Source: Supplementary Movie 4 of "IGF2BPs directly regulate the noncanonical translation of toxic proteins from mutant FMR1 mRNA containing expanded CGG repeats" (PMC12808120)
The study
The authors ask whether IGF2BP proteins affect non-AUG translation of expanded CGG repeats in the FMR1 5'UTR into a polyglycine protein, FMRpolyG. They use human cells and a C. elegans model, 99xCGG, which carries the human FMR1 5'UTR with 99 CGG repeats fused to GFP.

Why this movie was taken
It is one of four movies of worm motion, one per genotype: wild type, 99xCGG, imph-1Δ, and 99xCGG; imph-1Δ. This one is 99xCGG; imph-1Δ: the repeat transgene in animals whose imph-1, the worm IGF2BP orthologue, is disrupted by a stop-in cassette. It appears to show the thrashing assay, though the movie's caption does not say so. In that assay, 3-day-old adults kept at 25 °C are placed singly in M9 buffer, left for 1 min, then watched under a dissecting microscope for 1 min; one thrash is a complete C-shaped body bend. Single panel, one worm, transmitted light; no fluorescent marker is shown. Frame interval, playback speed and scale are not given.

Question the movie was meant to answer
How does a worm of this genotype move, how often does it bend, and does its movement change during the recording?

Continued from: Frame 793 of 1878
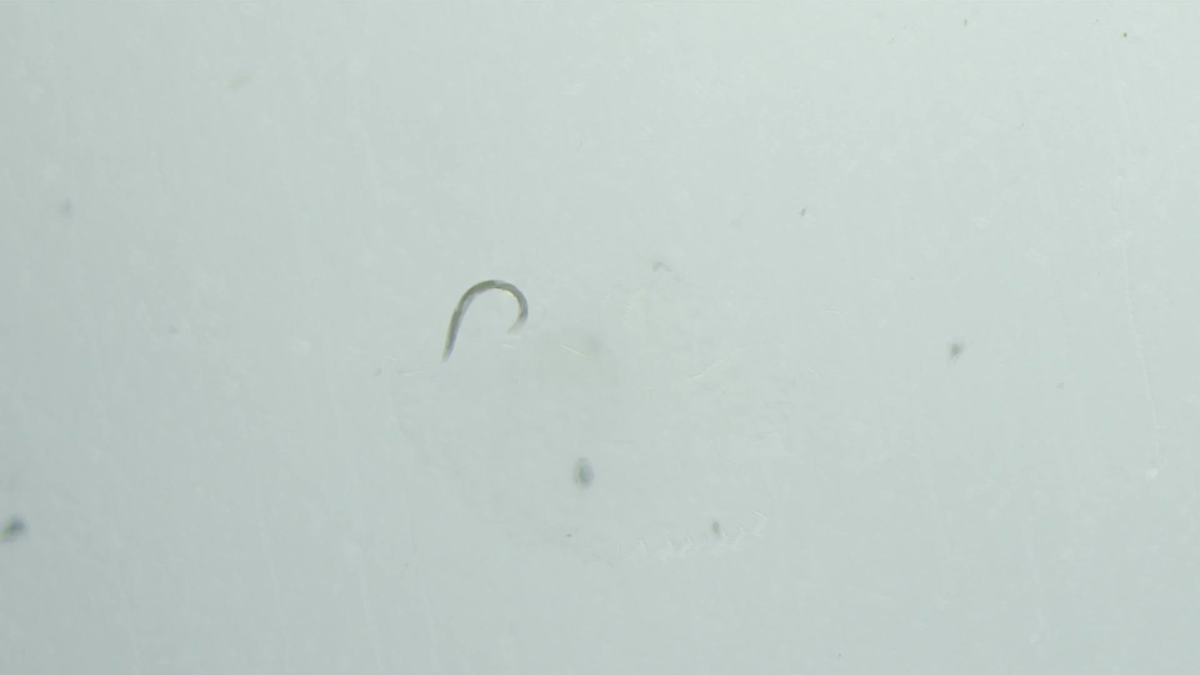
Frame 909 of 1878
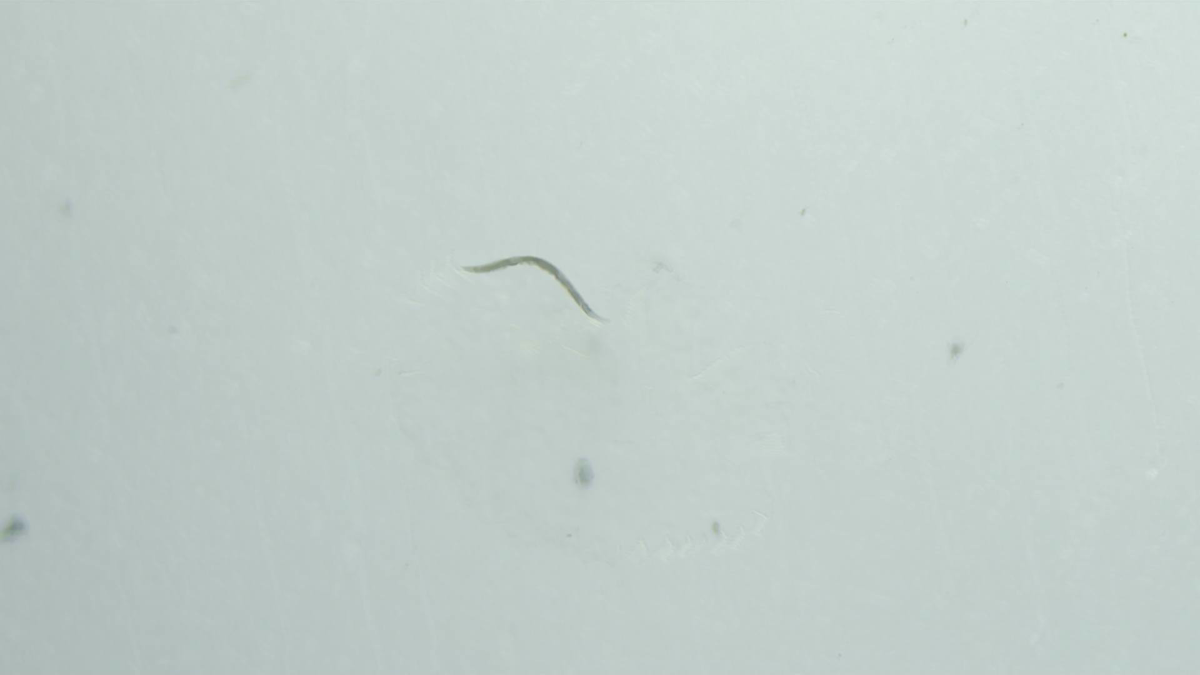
The worm comes out of the hook facing a new way, then resumes fairly straight forward swimming, so the deep anterior contraction did act as a steering stroke. The hook first tightens until the head points back toward the body, then passes down the body as the head swings out. The whole stroke takes about 47 frames, against 27–30 in the cycles before it, and the body axis turns about 40° across it. As at frames 125–158 and near 289, one strong contraction both steers and delays the next switch.

After that the bends are shallower and more even, and the rhythm quickens at once to 23–25 frames per cycle. The worm moves on between strokes, leaving a new zigzag behind its tail, and the axis drifts by only about 3–4° per cycle. Shallower bends come with faster cycling, so they need not mean weakness.

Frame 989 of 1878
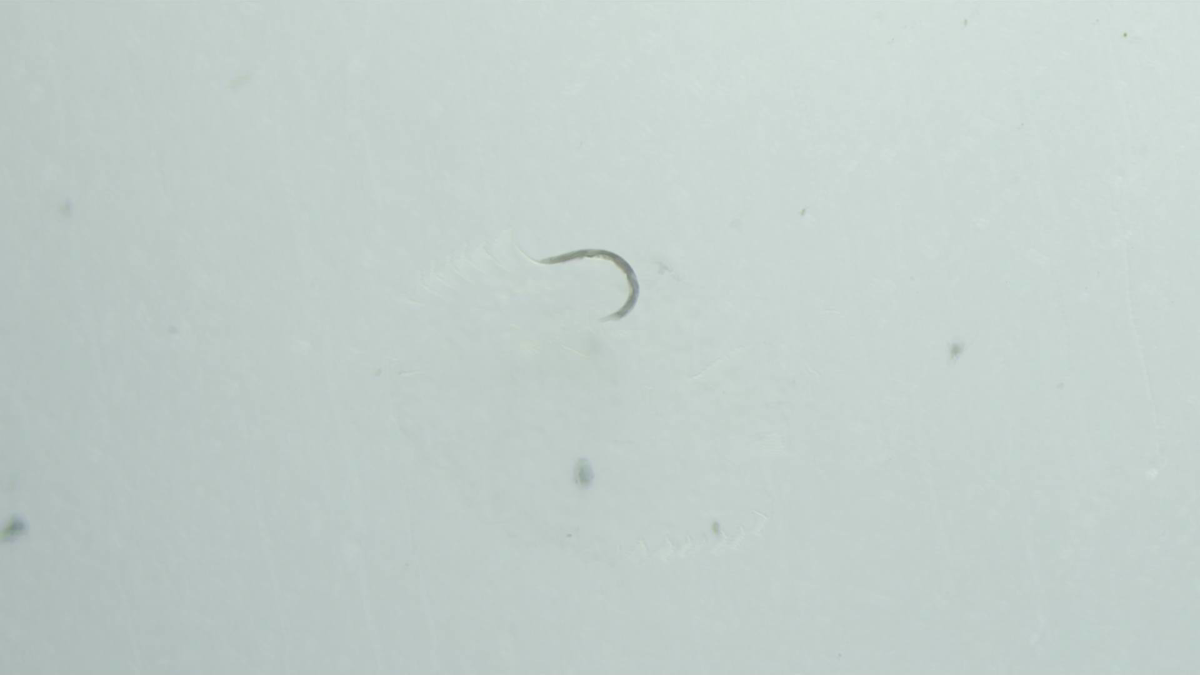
The worm swims forward, then drives a much stronger contraction in the front half of its body, probably starting another turn. It advances about two-fifths of its length, with bends still passing head to tail.

The cycle lengthens as the bends deepen: the shallow strokes at the start take about 23 frames, then 25, and the more strongly bent one just before the current C takes 29. In the current deep C, the front-half muscle is still holding its bend while the tail half has not yet followed. This fits the idea that a deep anterior contraction takes longer to build and pass on, rather than a lasting change in the motor circuit.

The return of a strong bend also argues against fatigue. The zigzag grows behind the tail as it advances, so repeated sweeps probably still touch a surface. Whether the C reorients the worm is not yet visible.

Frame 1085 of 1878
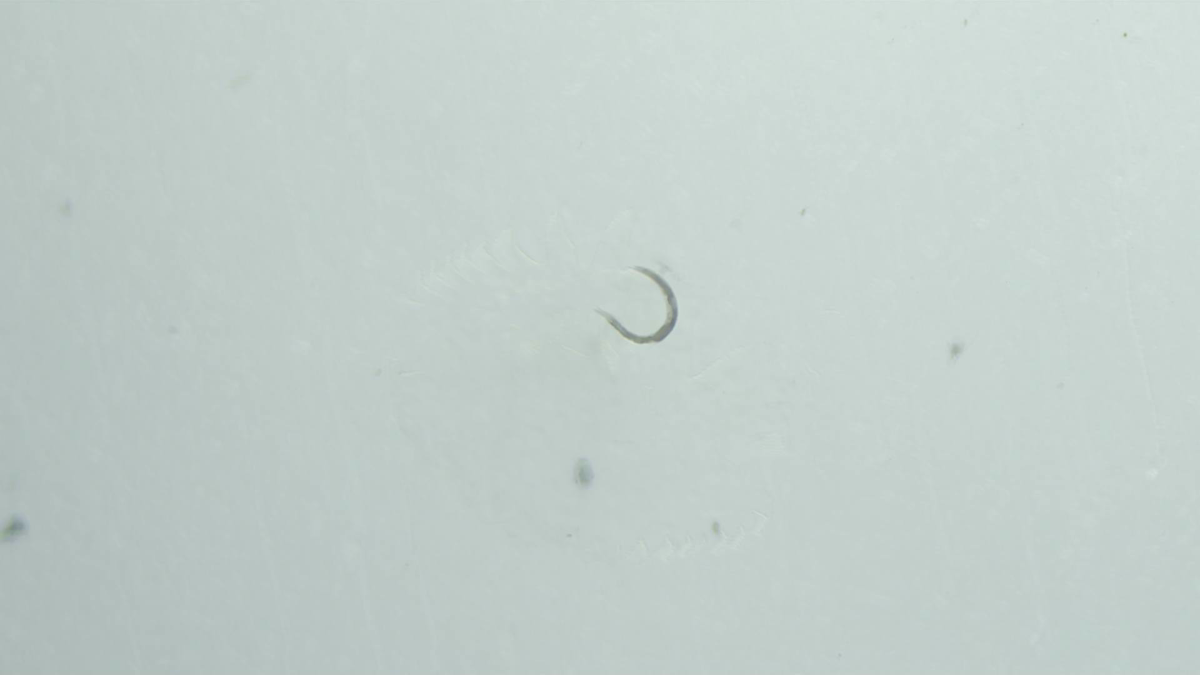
The worm turns the deep anterior bend of frame 989 into a sustained turn made of successive deep strokes, and its motor circuit cycles more slowly while they last. The bend toward the inside of the turn forms in the head half, fills the midbody as a C, then lies in the tail half as the head half curves the other way. The first such stroke takes about 40 frames and the next about 46, against 23–29 before, and a third is under way in the current C.

The body axis swings about 25° with the first stroke and 40° with the second, always toward the concave side. Stronger, longer contraction on the inner side probably both steers and delays the wave, as in each earlier deep stroke. The worm shifts by about two-fifths of its length over the whole interval, so much of the muscle work reorients it. With bends this deep, the slowing looks tied to turning rather than weakness; faster straight swimming afterward would support that.

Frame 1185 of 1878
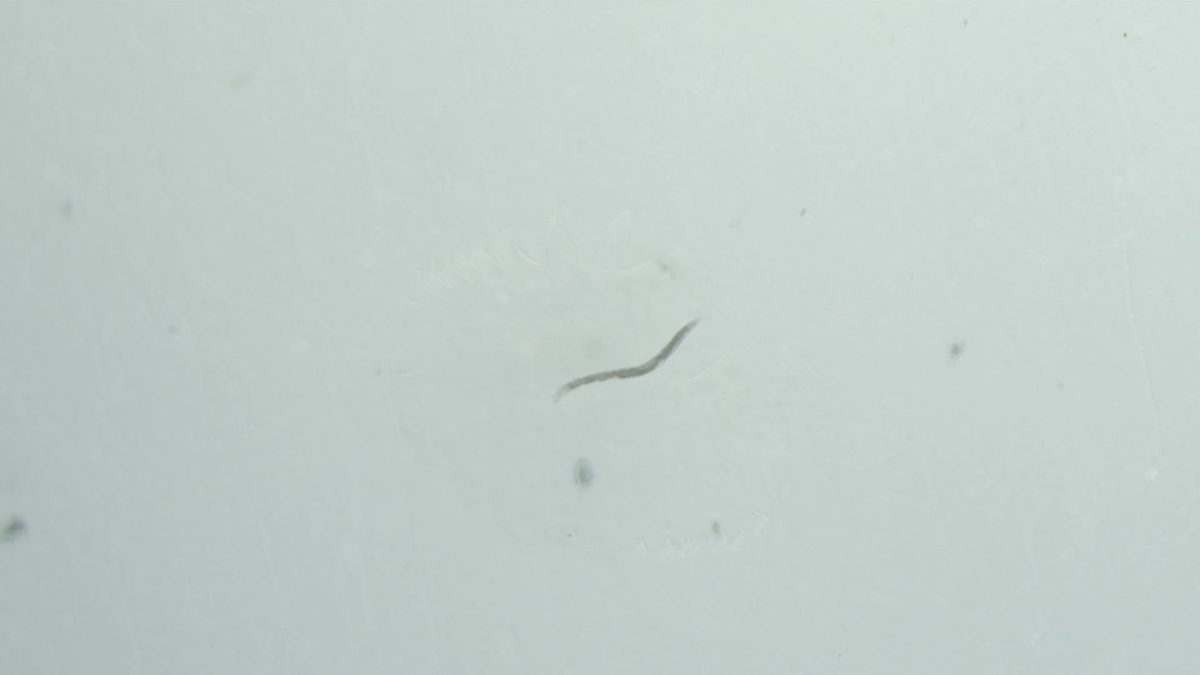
The worm leaves the turn and swims forward again, and its motor circuit speeds up as soon as the bends become shallower. The body-wall muscle releases the deep C within about 17 frames, leaving an opposite bend behind the midbody; that third deep stroke lasted about 40 frames and swung the axis by another 45° or so. Gentle S shapes and open bends follow, each travelling head to tail, while the worm advances about a third of its length toward its paler end.

The new cycles take 23–24 frames each, like the 23–25 after the earlier turn and barely more than half as long as the deep strokes. This recovery within one stroke supports slowing tied to deep turning strokes, and argues against fatigue.

The body axis now swings only 3–4° per cycle, so the left-right bias in muscle drive has weakened.

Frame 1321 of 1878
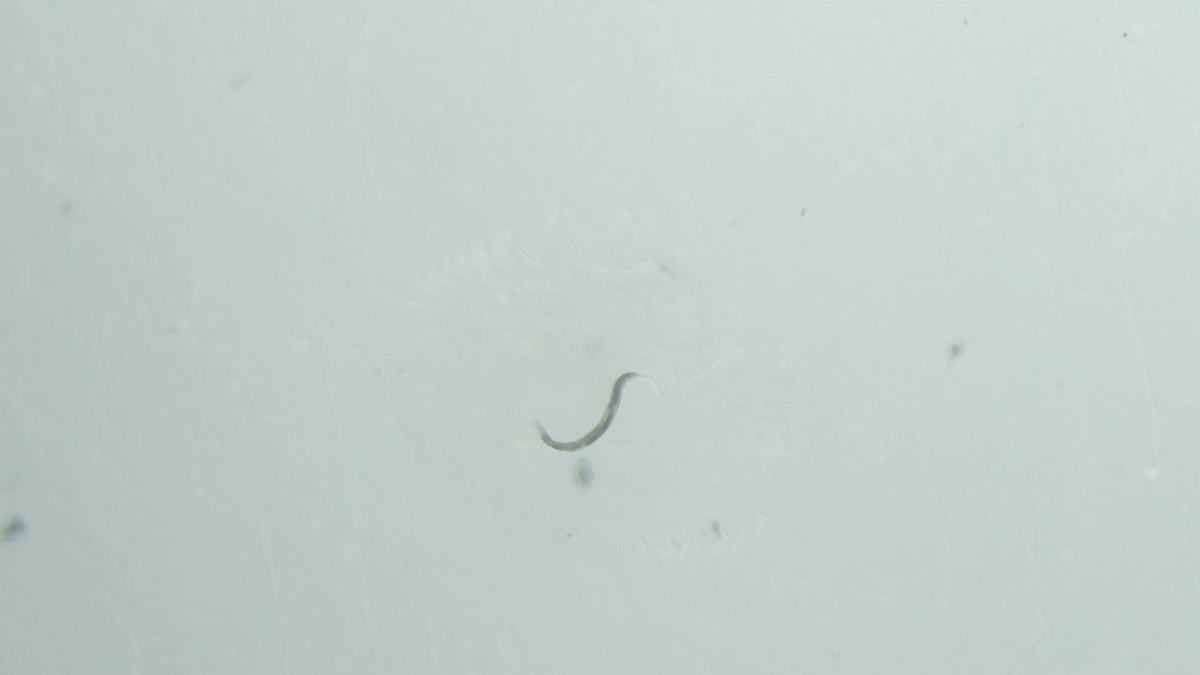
The worm keeps swimming forward, but its head now makes some deep bends without turning, and its tail half takes less part in the wave. It advances about two-fifths of its length. Ordinary cycles take 24–29 frames; one deep bend near frame 1233 stretches its cycle to about 35, and the current tight bend is another. As before, the deeper contraction lasts longer.

Unlike the earlier deep strokes, the one near 1233 leaves the body axis almost unchanged, and the sideways drift has now stopped. The bend is strong in the head half but fades behind the midbody, where earlier steering strokes stayed strong to the tail; perhaps a bend that is not carried through cannot swing the body round.

From about frame 1289 the tail tip stays hooked to one side while the front keeps alternating. Posterior drive may be weaker, or the tail may be caught against the surface, since a fine track runs from it. The front half shows no lack of force.

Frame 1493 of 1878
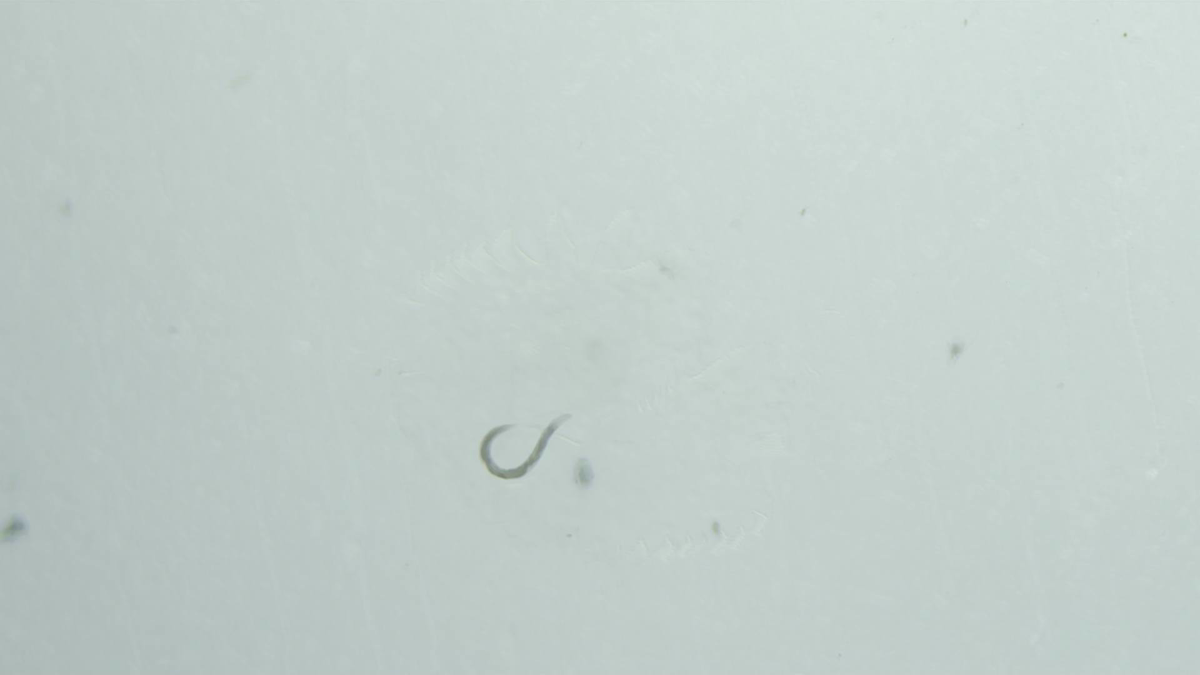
The worm stops taking shallow, forward strokes and its anterior muscle contracts hard enough to curl the body into a closed ring, so strong force is still available late in the recording. The contraction at frame 1321 did not lead into a turn. The front half first keeps cycling every 23–30 frames, while the rear half hardly bends and the worm gains only about 6% of its length per stroke, against about 10% earlier.

From about frame 1430 the head hooks to the side opposite all the earlier steering strokes, and within 30 frames the curl takes in most of the front half. The ring is then held almost still for roughly 25–30 frames, the only clear standstill so far; a held posture needs sustained one-sided contraction, so this is not a loss of drive.

By the end the head pushes across the tail and swings out on the far side, leaving the bend in the tail half as an open loop. In crawling worms, a head that crosses right over the body marks a "delta" turn, deeper than the classical omega turn (PMC5030097). This coil looks alike, and it has brought the head round to face nearly back along its former path.

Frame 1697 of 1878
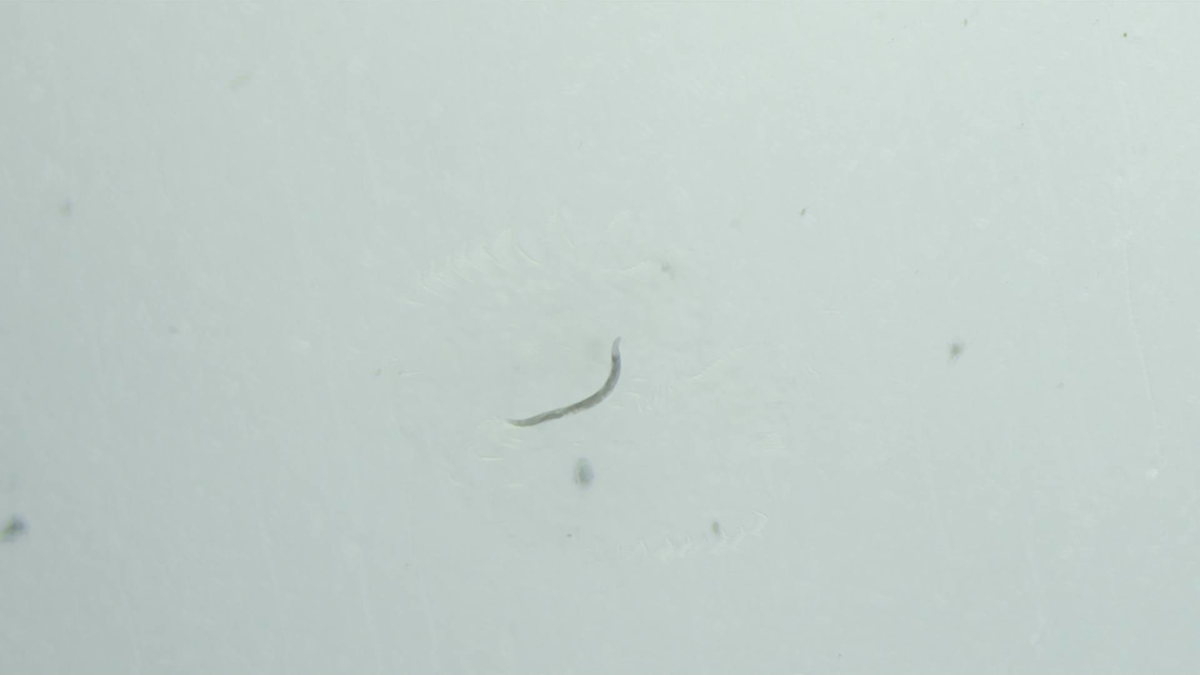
The worm swims off on a heading roughly opposite to the one before its coil, at first with weak strokes. The coil bend leaves by the tail while the head, now the leading end, makes another deep C toward the same side near frame 1521. The body-wall muscle then straightens the body and bends it the other way by frame 1545.

For about 60 frames the worm makes almost no progress, but it does not stop: the head keeps bending to alternate sides, with cycles of about 31–33 frames. These bends fade by the midbody, and the rear half stays nearly straight. Rhythm generation therefore continues while the force passed to the rear is low; reduced motor drive, or brief recovery after the long contraction, could explain that.

From about frame 1600 the bends again travel along the whole body. Cycles take 22–30 frames and the worm advances about a third of its length, leaving fresh marks behind its tail. The slow strokes were thus temporary, which argues against lasting motor failure. Head bends remain deeper toward the coil's side than away from it.

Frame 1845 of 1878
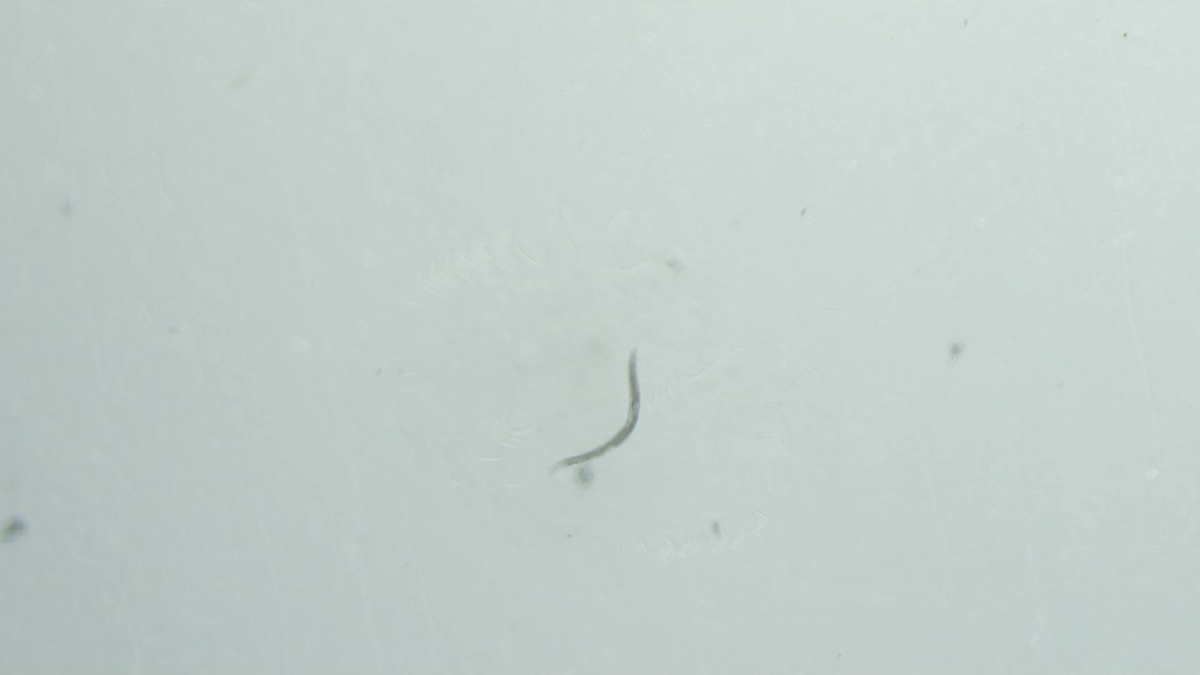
The worm folds its front half back almost against the rest of its body, then swims off on a sharply different heading, completing an omega-type turn. Strong one-sided contraction starts at the head near frame 1709 and makes a hairpin within about 15 frames. The pale head then slides back along the body and emerges as the fold opens, about 35 frames after it began, while the tail is drawn round behind it. In other C. elegans, an omega turn likewise slides the head along the body (PMC5030097). The fold bends to the side opposite the coil, the side of the earlier steering strokes, and turns the worm by about 120°. No backward swimming precedes it.

The motor circuit then returns to its usual rhythm at once, with head-to-tail cycles of 23–29 frames. The worm advances roughly a quarter of its length over the last two, and deeper bends on the inner side carry the turn a further 25° or so. Strong contraction and renewed progress this late weaken the case for lasting slowing or fatigue, although they cannot show whether loss of imph-1 is responsible.

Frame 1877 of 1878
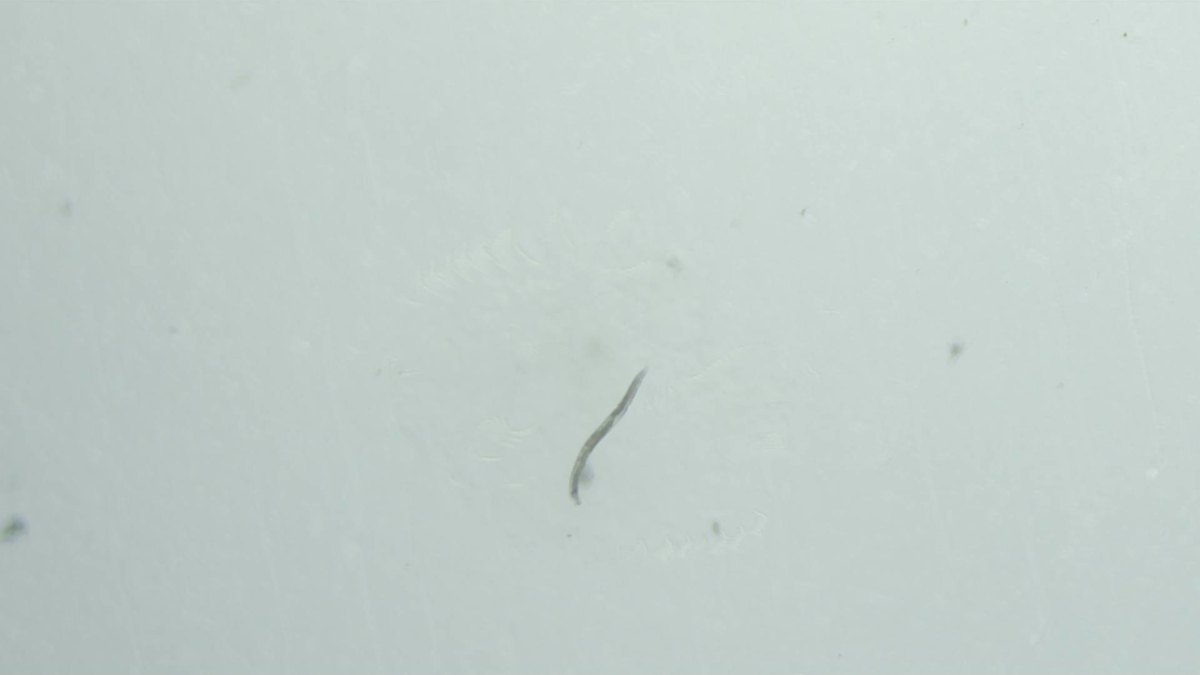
The worm ends the recording still swimming forward with an intact rhythm. The motor circuit starts each bend at the head, and muscle contraction passes toward the tail: a midbody C at frame 1845 gives way within about 12 frames to a C on the other side. That bend lies nearer the tail a few frames later, when the first side is already contracting again in the head half.

A full cycle here takes 28–29 frames. If the movie is one minute in real time, this is roughly 65 full cycles per minute, close to the pace of the opening strokes.

The worm gains only about a tenth of its length, as expected for little more than one stroke. The head bends are as deep as earlier, so the nearly straight final posture is a hand-over between bends rather than weaker drive. This animal turned and varied its stroke without lasting slowing, but any rescue by imph-1 loss needs comparison with the other genotypes.

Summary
The worm swims by contracting body-wall muscle on alternate sides; its motor circuit passes each bend from head to tail throughout. From frame 1 to about frame 780 it swims forward along a curving path, with ordinary cycles of 24–31 frames and two deep steering strokes of 42–43 frames (115–158 and 241–283). A third (778–825) takes 47 frames, and three more in a row (974–1100) take 40–46. Each turns the body about 25–45° to the same side, and quick, shallow strokes of 23–25 frames follow the turns.

From about frame 1256 the tail half bends less and progress per stroke falls. At frame 1430 the worm coils to the opposite side, holds the ring nearly still for 25–30 frames, then pushes its head across its tail and leaves on a nearly reversed heading. Weak strokes precede renewed swimming from about frame 1600. An omega-type hairpin at 1709–1745 turns it about 120°, and ordinary swimming lasts to the end.

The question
This worm makes about 62 full head-to-tail cycles in 1,878 frames, counting the coil and hairpin as one each. If the movie lasts about one minute, that is about 60 cycles per minute, or roughly 120 if each one-sided C counts.

Its movement changes in episodes: deep strokes slow it, shallow ones speed it up, and it stands still only in the held coil. Ordinary cycles take about 28 frames in the first 300, 24–26 through the middle and 27 at the end, so there is no lasting slowing.

In the companion movies, the wild-type worm makes about 88 cycles (21 frames each), the imph-1Δ worm about 67, and the 99xCGG worm only about 35–40 weak head bends that fade toward a constantly hooked tail. This worm thus swims far better than that 99xCGG worm and much like the imph-1Δ one, but below wild type. That fits a rescue, yet one worm per genotype cannot establish it, and FMRpolyG is not visible here.

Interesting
First, deep strokes last longer: across 49 cycles, bend depth in the head and cycle length rise together (rank correlation 0.75). Large contractions may delay proprioceptive switching. I am confident of the association, not the cause. The wild-type movie also has occasional deep, slow strokes, so they need not reflect the transgene. Imaging motor-neuron and muscle calcium during such strokes could test the cause.

Second, the worm drifts to one side by about 5° per cycle (310–586), then 10° (586–778), then 4°, and stops by about 1221. Bends toward that side are deeper, so biased muscle drive is likely. In crawling worms, losing two TRP channels in the SMDD head neurons causes ventral circling (PMC6010301). Tracking many worms with dorsal and ventral identified would show whether this bias belongs to the genotype.

Third, zigzag marks persist along the path (frames 421, 1321 and 1877), suggesting that the body touches a soft surface. In other C. elegans, added mechanical resistance lowers both wavelength and frequency (PMC4277086). The wave here is still about 1.3 body lengths long, so the load is probably modest. I am confident of the marks, moderately of contact. Repeating the assay at different fluid depths would test it.

